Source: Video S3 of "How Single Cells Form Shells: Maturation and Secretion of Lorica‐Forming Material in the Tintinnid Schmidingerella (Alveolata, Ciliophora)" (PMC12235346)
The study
Tintinnids are marine planktonic ciliates living in a shell (lorica). At division the rear daughter (opisthe) keeps the old lorica, and the front daughter (proter) builds a new one from lorica-forming material made beforehand as intracellular granules. The authors use electron microscopy and live light microscopy to study how this material matures, is secreted and becomes a lorica.

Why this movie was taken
It is part of the live observations of cells shortly before fission. It shows a detail of one living very late divider from a monoclonal culture (strain SPMC 176, Northeast Pacific), untreated and unstained, by interference contrast at 2000× magnification. There is no fluorescent marker; contrast is optical. Lorica-forming granules appear highly refractile in living cells. Cilia may also be visible. The file opens with a title card and ends with a credit card; many frames are repeats. Frame interval, playback speed and scale are not stated.

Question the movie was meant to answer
How are the lorica-forming granules arranged in the living cell just before division, and does their arrangement change?

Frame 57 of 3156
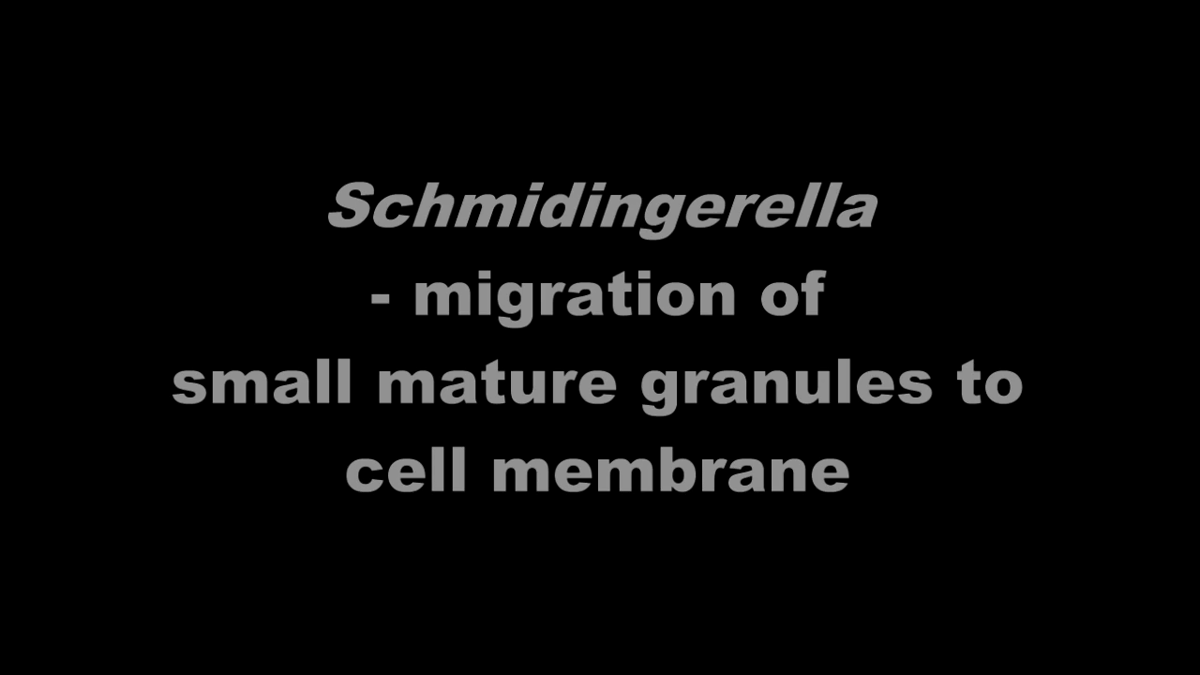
A tintinnid such as Schmidingerella is a single ciliate that feeds and swims with a crown of membranelles at its front end and lives attached inside a secreted shell, the lorica. Division creates a housing problem: the rear daughter keeps the old lorica, so the front daughter must build its own. The cell therefore makes the wall material beforehand and stores it as membrane-bound granules in the cytoplasm. In secretory systems generally, such cargo condenses as it matures, moves to the cell cortex, often along cytoskeletal tracks, and docks beneath the plasma membrane until exocytosis. Stockpiling would let the proter release much material within a short time once it separates.

This movie probes the last step before release in a very late divider, where dense granules should stand out by their high refractility without any stain. The things to follow are whether granules lie deep or line the cell surface, and whether they travel directionally or merely jostle or get carried by cytoplasmic flow.

No cell is visible yet. The title card names the authors' interpretation, migration of small mature granules to the cell membrane, so the granules' starting arrangement and any movement remain to be shown.

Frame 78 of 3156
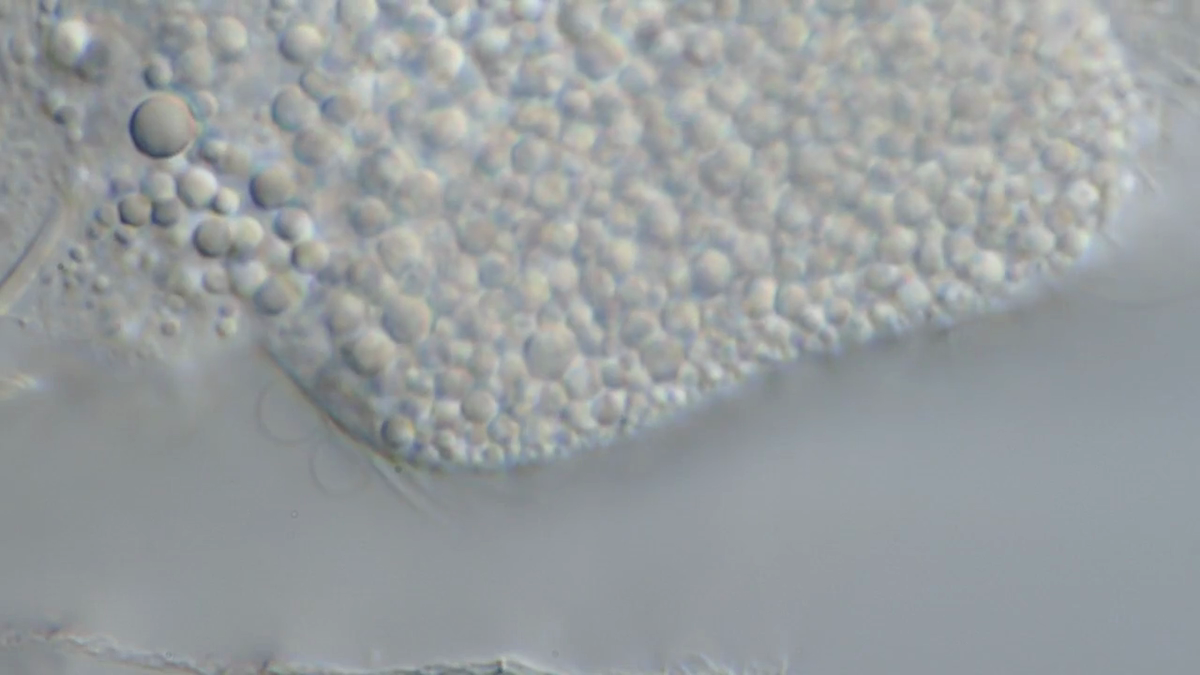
The late divider has already stockpiled its wall material. Refractile spheres, most of them probably lorica-forming granules, pack one lobe of the cell so tightly that little clear cytoplasm remains between them. The lobe is probably the bulging ventral side of the front daughter, where fixed very late dividers hold almost all of this material under the long lateral ciliary rows (PMC11853588). The granules are sorted by size: larger spheres dominate the interior, while much smaller ones crowd beneath the plasma membrane along the free edge, several deep at the lobe's rounded corner. Fixed cells show the same pattern, a peripheral stripe of small granules embedded in bigger ones (PMC11853588), so this is probably a real arrangement of the cell and not just an effect of its thin margin. How the small granules got there, by migration or by filling the narrow space at the edge, is open.

Next to the lobe, spheres of very mixed size lie in looser, clearer cytoplasm. Some of these may be food vacuoles or lipid droplets, which this contrast cannot separate from granules.

The granules hold their positions as the picture fades in, so the arrangement predates the recording and migration is not yet shown. No material is seen leaving the cell.

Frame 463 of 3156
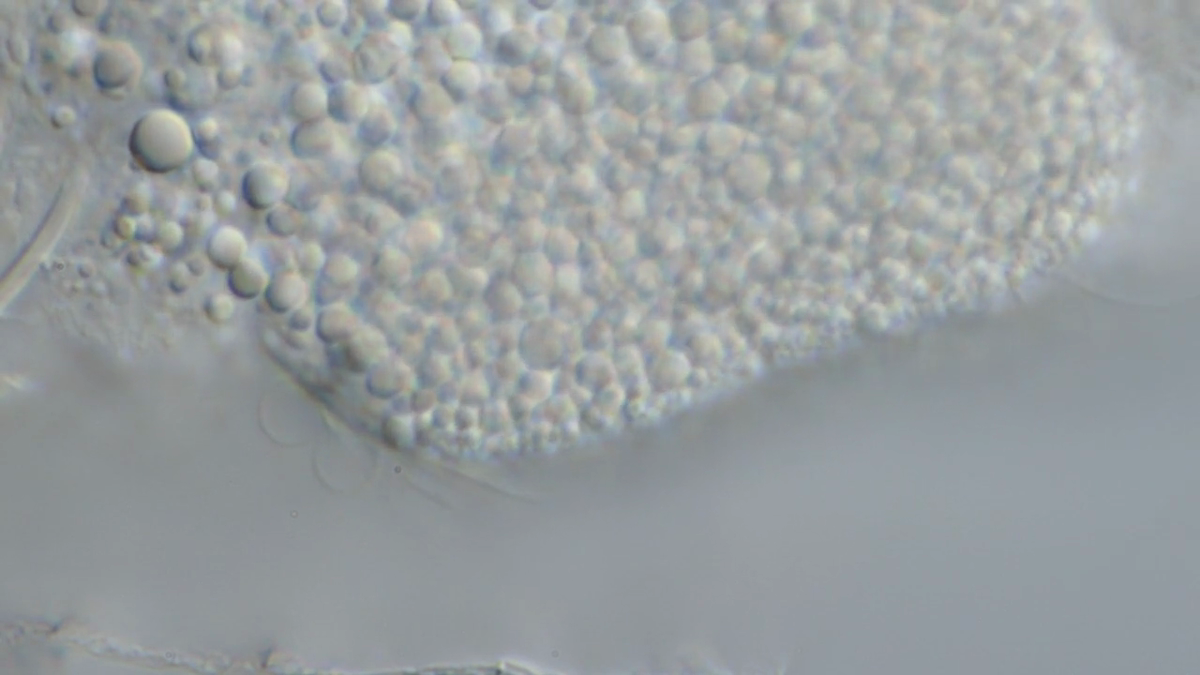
The cell jerks repeatedly but carries its store along almost unchanged. Three times (near frames 103, 229 and 409) the lobe jumps outward by about the width of a small granule and then settles back over a few tens of frames. The debris outside stays fixed and the looser cytoplasm mostly moves less, so the cell itself moves and tilts. Ciliary beating or a contraction could drive this.

The cell also moves some of its inclusions. In the looser cytoplasm beside the granule-packed lobe, two medium-sized spheres shift toward the lobe's side margin, mostly in the second half of the interval. The leading one ends up beside another sphere already there, so a short row now lines the margin. The largest sphere nearby creeps only about a quarter of its own width, so this is not simply the whole cell sliding. Local cytoplasmic flow or transport along the cytoskeleton could each cause it, and whether these spheres are lorica-forming granules is unknown.

Inside the lobe the store is mostly rearranged by small shifts between neighbours, probably because close packing limits free travel. The cortical band of small granules persists and looks finer along part of the free edge, which a small tilt or focus change could also produce. None is followed from the interior to the membrane, and no release is visible.

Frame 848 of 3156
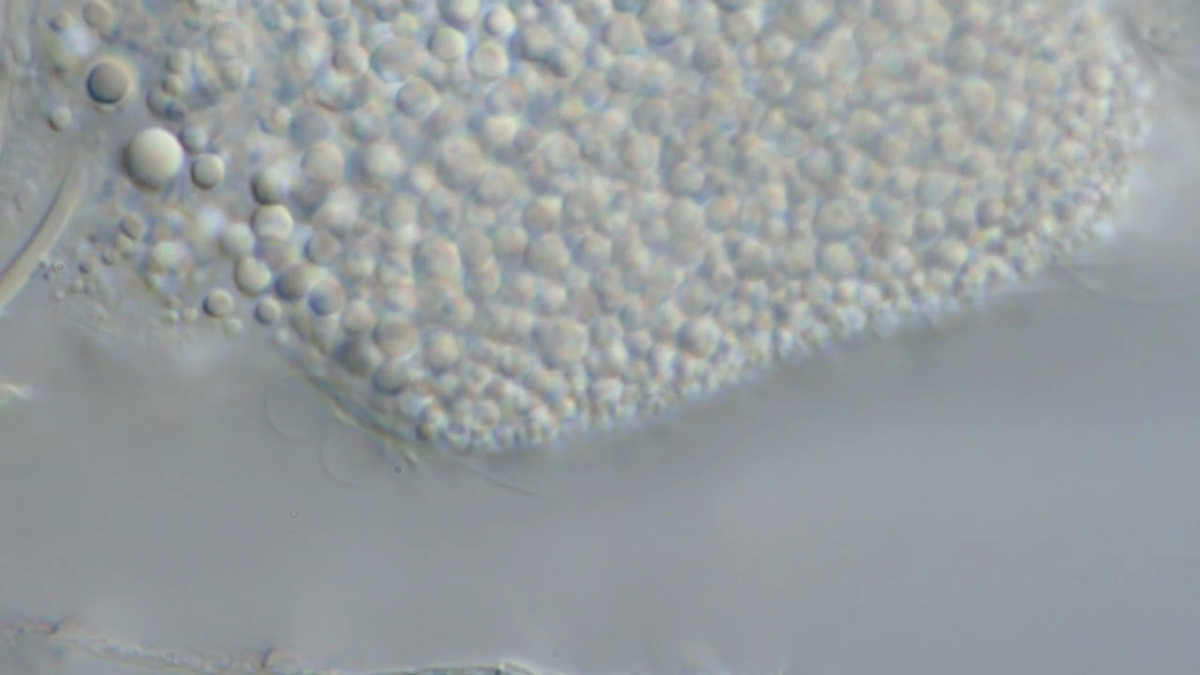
The cell keeps stirring its looser cytoplasm, but transport there does not follow a sustained route. The short row of medium spheres beside the lobe holds through the first part of the interval, then breaks up as neighbours slide between and over one another into a compact cluster. None streams on along the margin, which weakens the case for a fixed track and better fits local flow and crowding, although brief motor-driven moves remain possible.

The whole cell keeps jerking, near frames 559, 655 and 817. Each time the lobe jumps outward by roughly one small granule's width and settles back, so the motion recurs every hundred frames or so, up to nearly two hundred.

In the lobe, small granules at the rounded corner seem to reach deeper, where larger spheres lay among them before. But the layer's apparent depth and the mix of sizes fluctuate as spheres go in and out of focus, and along the corner as a whole the fine layer stays about two small granules deep, so net migration is not established. Along the adjoining side, a streaked margin remains poor in small granules, so the cortex is not loaded evenly in this view. The granule-filled edge stays intact, with no visible release.

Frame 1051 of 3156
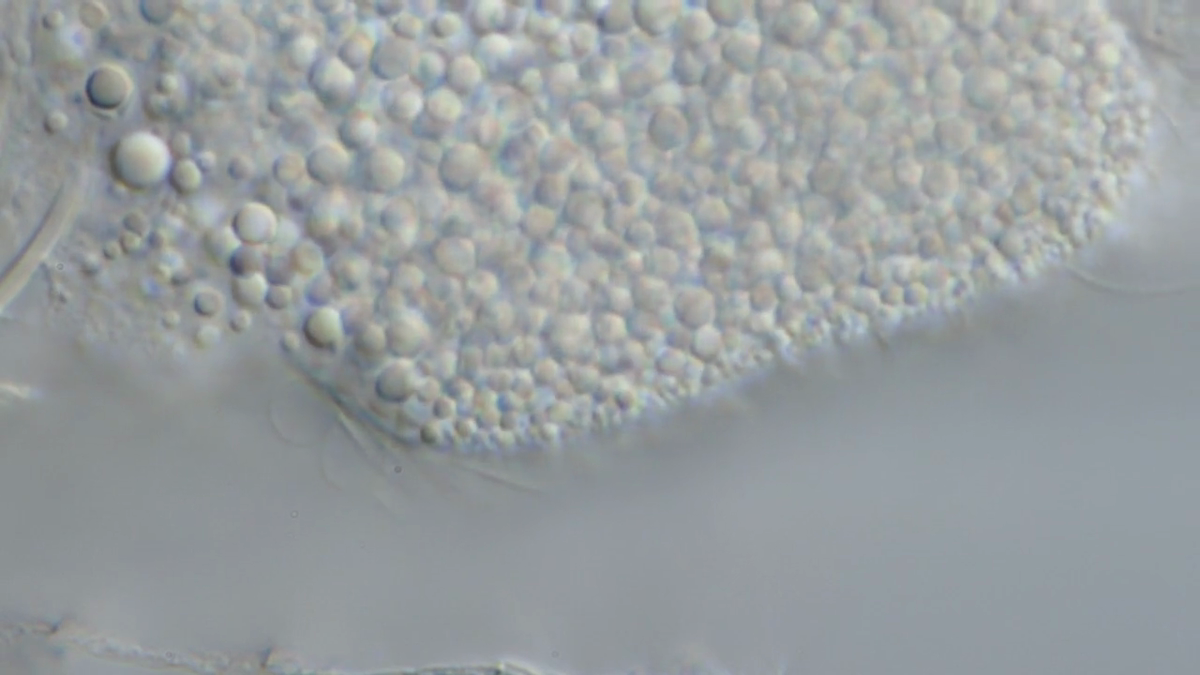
The looser cytoplasm is drifting as a region, which favours bulk flow over separate transport of individual inclusions. The largest sphere, its small companion and a prominent sphere in the cluster all creep away from the packed lobe, while another large inclusion and a sphere at the lobe's corner stay nearly in place. This roughly opposes the earlier shift toward the lobe, so a fixed one-way route looks less likely still. The cluster loosens, and a bright sphere sharpens late at the top of the lobe's side margin; rising from a deeper plane or a focus change could explain it.

The cell jerks once more, near frame 931, and now the cilia are seen to take part. The long, hair-like cilia at the corner break up into short dashes as the lobe jumps outward, and they stretch out again as it settles. Active ciliary beating is therefore a good candidate for the driver, though a body contraction could bend the cilia passively.

In the store, the size sorting holds: fine granules line the free edge while larger ones fill the interior. The edge band coarsens and then looks finer again, so this is not clear net loading. A larger sphere also sits at the corner beside the small granules, so cortical position is not exclusive to the small class. The edge shows no clear release.

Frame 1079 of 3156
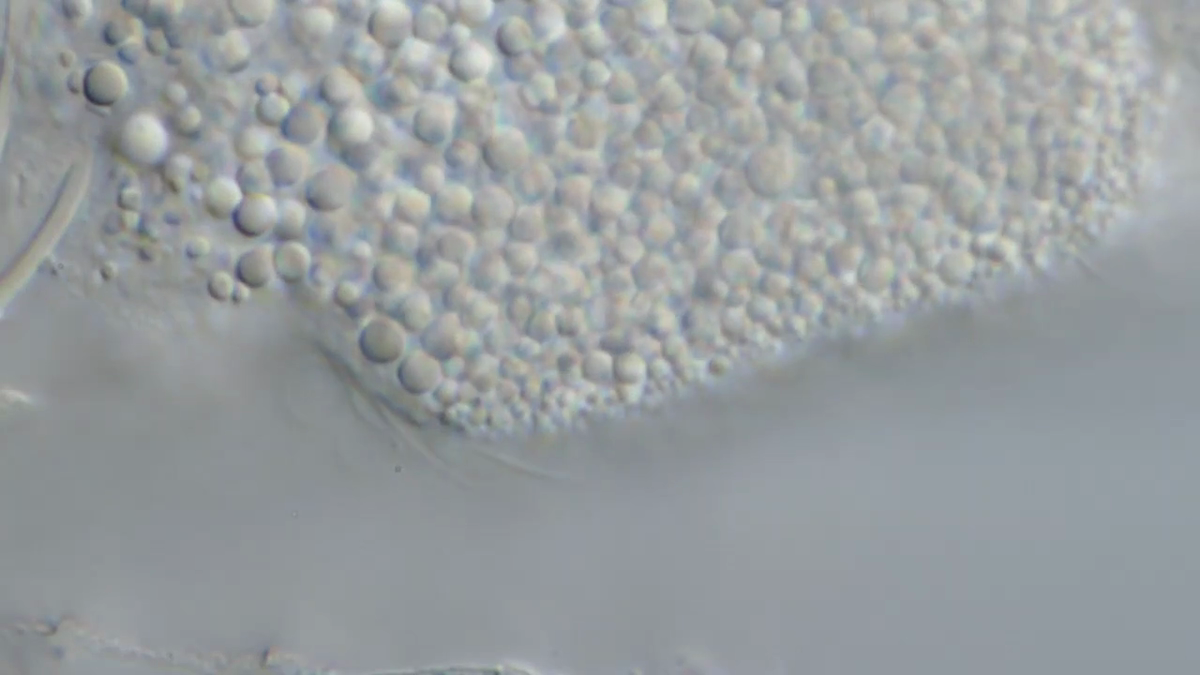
The cell keeps the same overall layout, with larger spheres inside the lobe and fine granules at its free edge, while individual neighbours have changed. The recording fades out and resumes after a gap of unknown length, so this compares two states rather than following a movement. That the sorting holds across the break suggests a maintained arrangement, not a passing result of stirring.

The largest sphere in the looser cytoplasm is almost where it was, but the cluster beside it is replaced by more medium spheres bordering the lobe, and two sizeable spheres now sit along the lobe's side margin. Flow may have carried them there, or focus may have moved to another depth. The fine band at the rounded corner looks shallower, with somewhat larger granules close behind, which gives no support to steady cortical loading. Within the new clip the inclusions barely move. Hair-like lines beside the corner, probably cilia, shift slightly, and no secretion is visible.

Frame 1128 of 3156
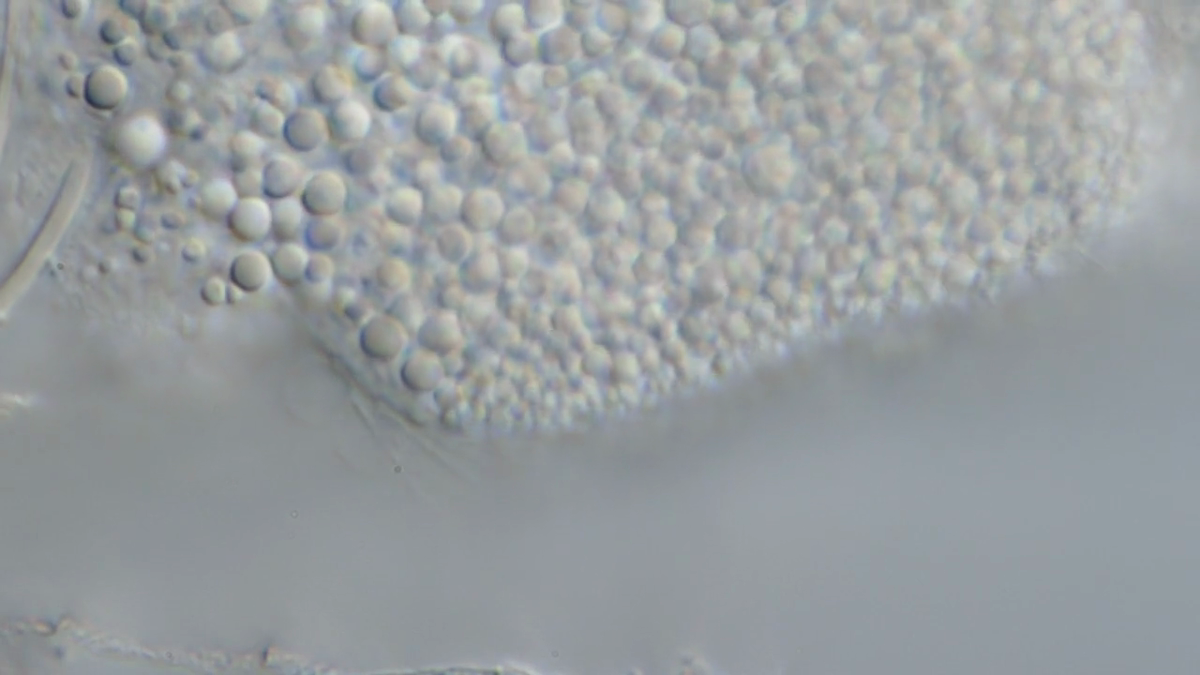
The cell's granule store stays essentially in place until the very end of the interval, when the next jerk begins. The two sizeable spheres on the lobe's side margin and the large inclusions in the looser cytoplasm hold position, and the medium spheres bordering the lobe move only slightly. Tight packing probably confines most granules to jostling on this timescale.

Late on, the whole lobe starts to move outward together. At nearly the same moment several medium spheres sharpen while the free edge and the long, probably ciliary lines beside the corner soften. A cell that tilts as it moves brings another depth into focus, which explains these changes better than granule transport.

Small granules then appear to reach farther inward at the rounded corner, although none is seen travelling there. This strengthens the doubt about the earlier deepening of the cortical band, which may likewise have come from sampling another plane. No secretion is visible.

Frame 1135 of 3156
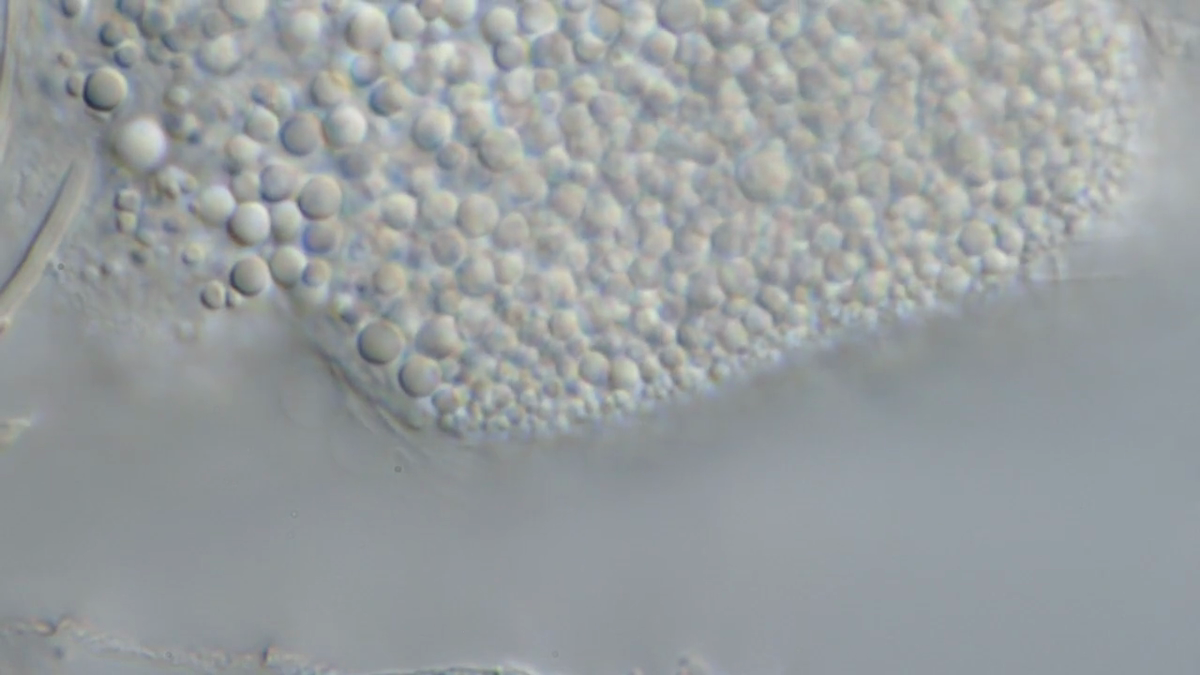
The cell completes a jerk in this short interval. The packed lobe moves farther outward and toward the looser cytoplasm, with its granules keeping their neighbours. The looser cytoplasm moves the same way but less, and debris outside stays fixed, so the cell itself shifts and tilts. This is the same kind of jump as in the first clip. The long lines beside the corner shorten as it happens, which again suggests that the cilia change their beat or posture, though a contraction of the cell is not excluded.

At the peak of the movement the free edge sharpens again and the small granules at the rounded corner seem to thin out, with medium granules visible close behind them. Such a fast change across many granules, without any seen travelling, points to the tilt bringing another depth into focus. The inward spread of small granules in the last note was therefore probably a different depth of the cell.

In this sharper view, small granules form a narrow cortical layer along the free edge and larger ones lie inside. That fits a sorted store close to its release site, but neither migration nor secretion is visible.

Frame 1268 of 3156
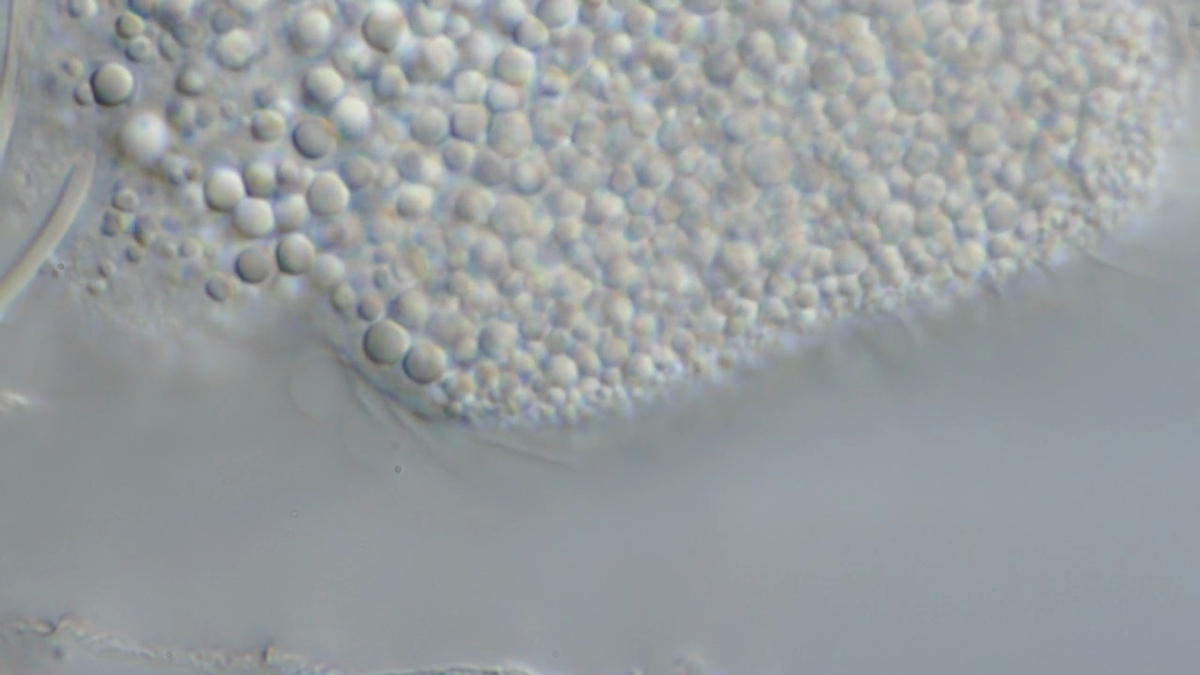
The cell recovers from its jerk and the store returns to its former place with its sorted layout unchanged. The lobe settles back over the first few tens of frames, its far end more than the part near the two large spheres, as expected if the cell had tilted. The far end's outward reach early in the interval is thus a return to its resting position and not growth. Fine granules show more broadly beneath that far end, but none is seen arriving from the interior, so this does not demonstrate migration.

Where the looser cytoplasm meets the lobe, the medium spheres stay clustered, and a few smaller ones come into view between them and the large pair, forming a loose chain along the side margin. They sharpen roughly where they lie, which fits a change of depth or small local shifts better than traffic along a track.

Long, fine lines, probably cilia, spread out again at the corner and along the free edge once the cell has come to rest. The granules beneath stay behind an intact margin, with no visible secretion.

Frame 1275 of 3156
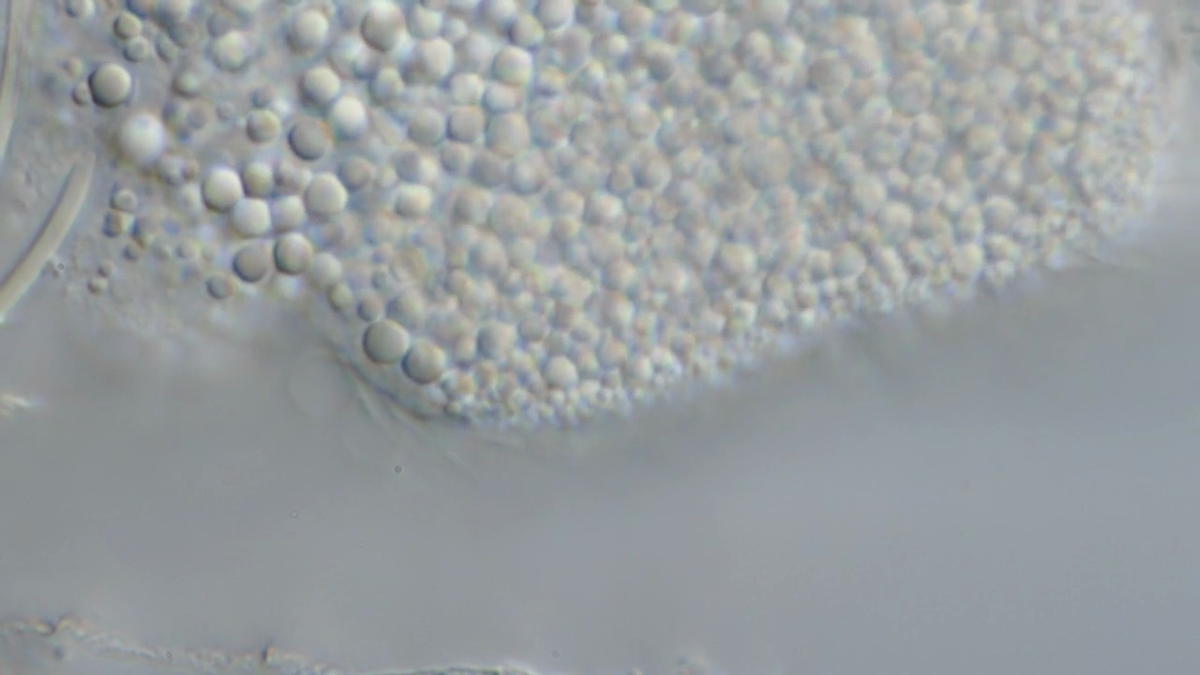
The cell's granule store did not visibly reorganise in this brief interval. Fine granules still line the free edge and rounded corner, larger ones fill the interior, and neighbours keep their places. The medium spheres in the looser cytoplasm creep very slightly away from the lobe, together and without changing order, while the large pair on the side margin stays put. That again fits a small regional flow or flexing of the cell better than transport of single inclusions.

The fine lines beside the corner and along the free edge fade while the adjacent granules stay about as sharp. They are probably cilia that moved out of the plane or blurred as they beat, since refocusing should soften the granules too. The lobe's far end also looks very slightly displaced, again by flexing of the cell. No granule reaches the membrane or leaves the cell.

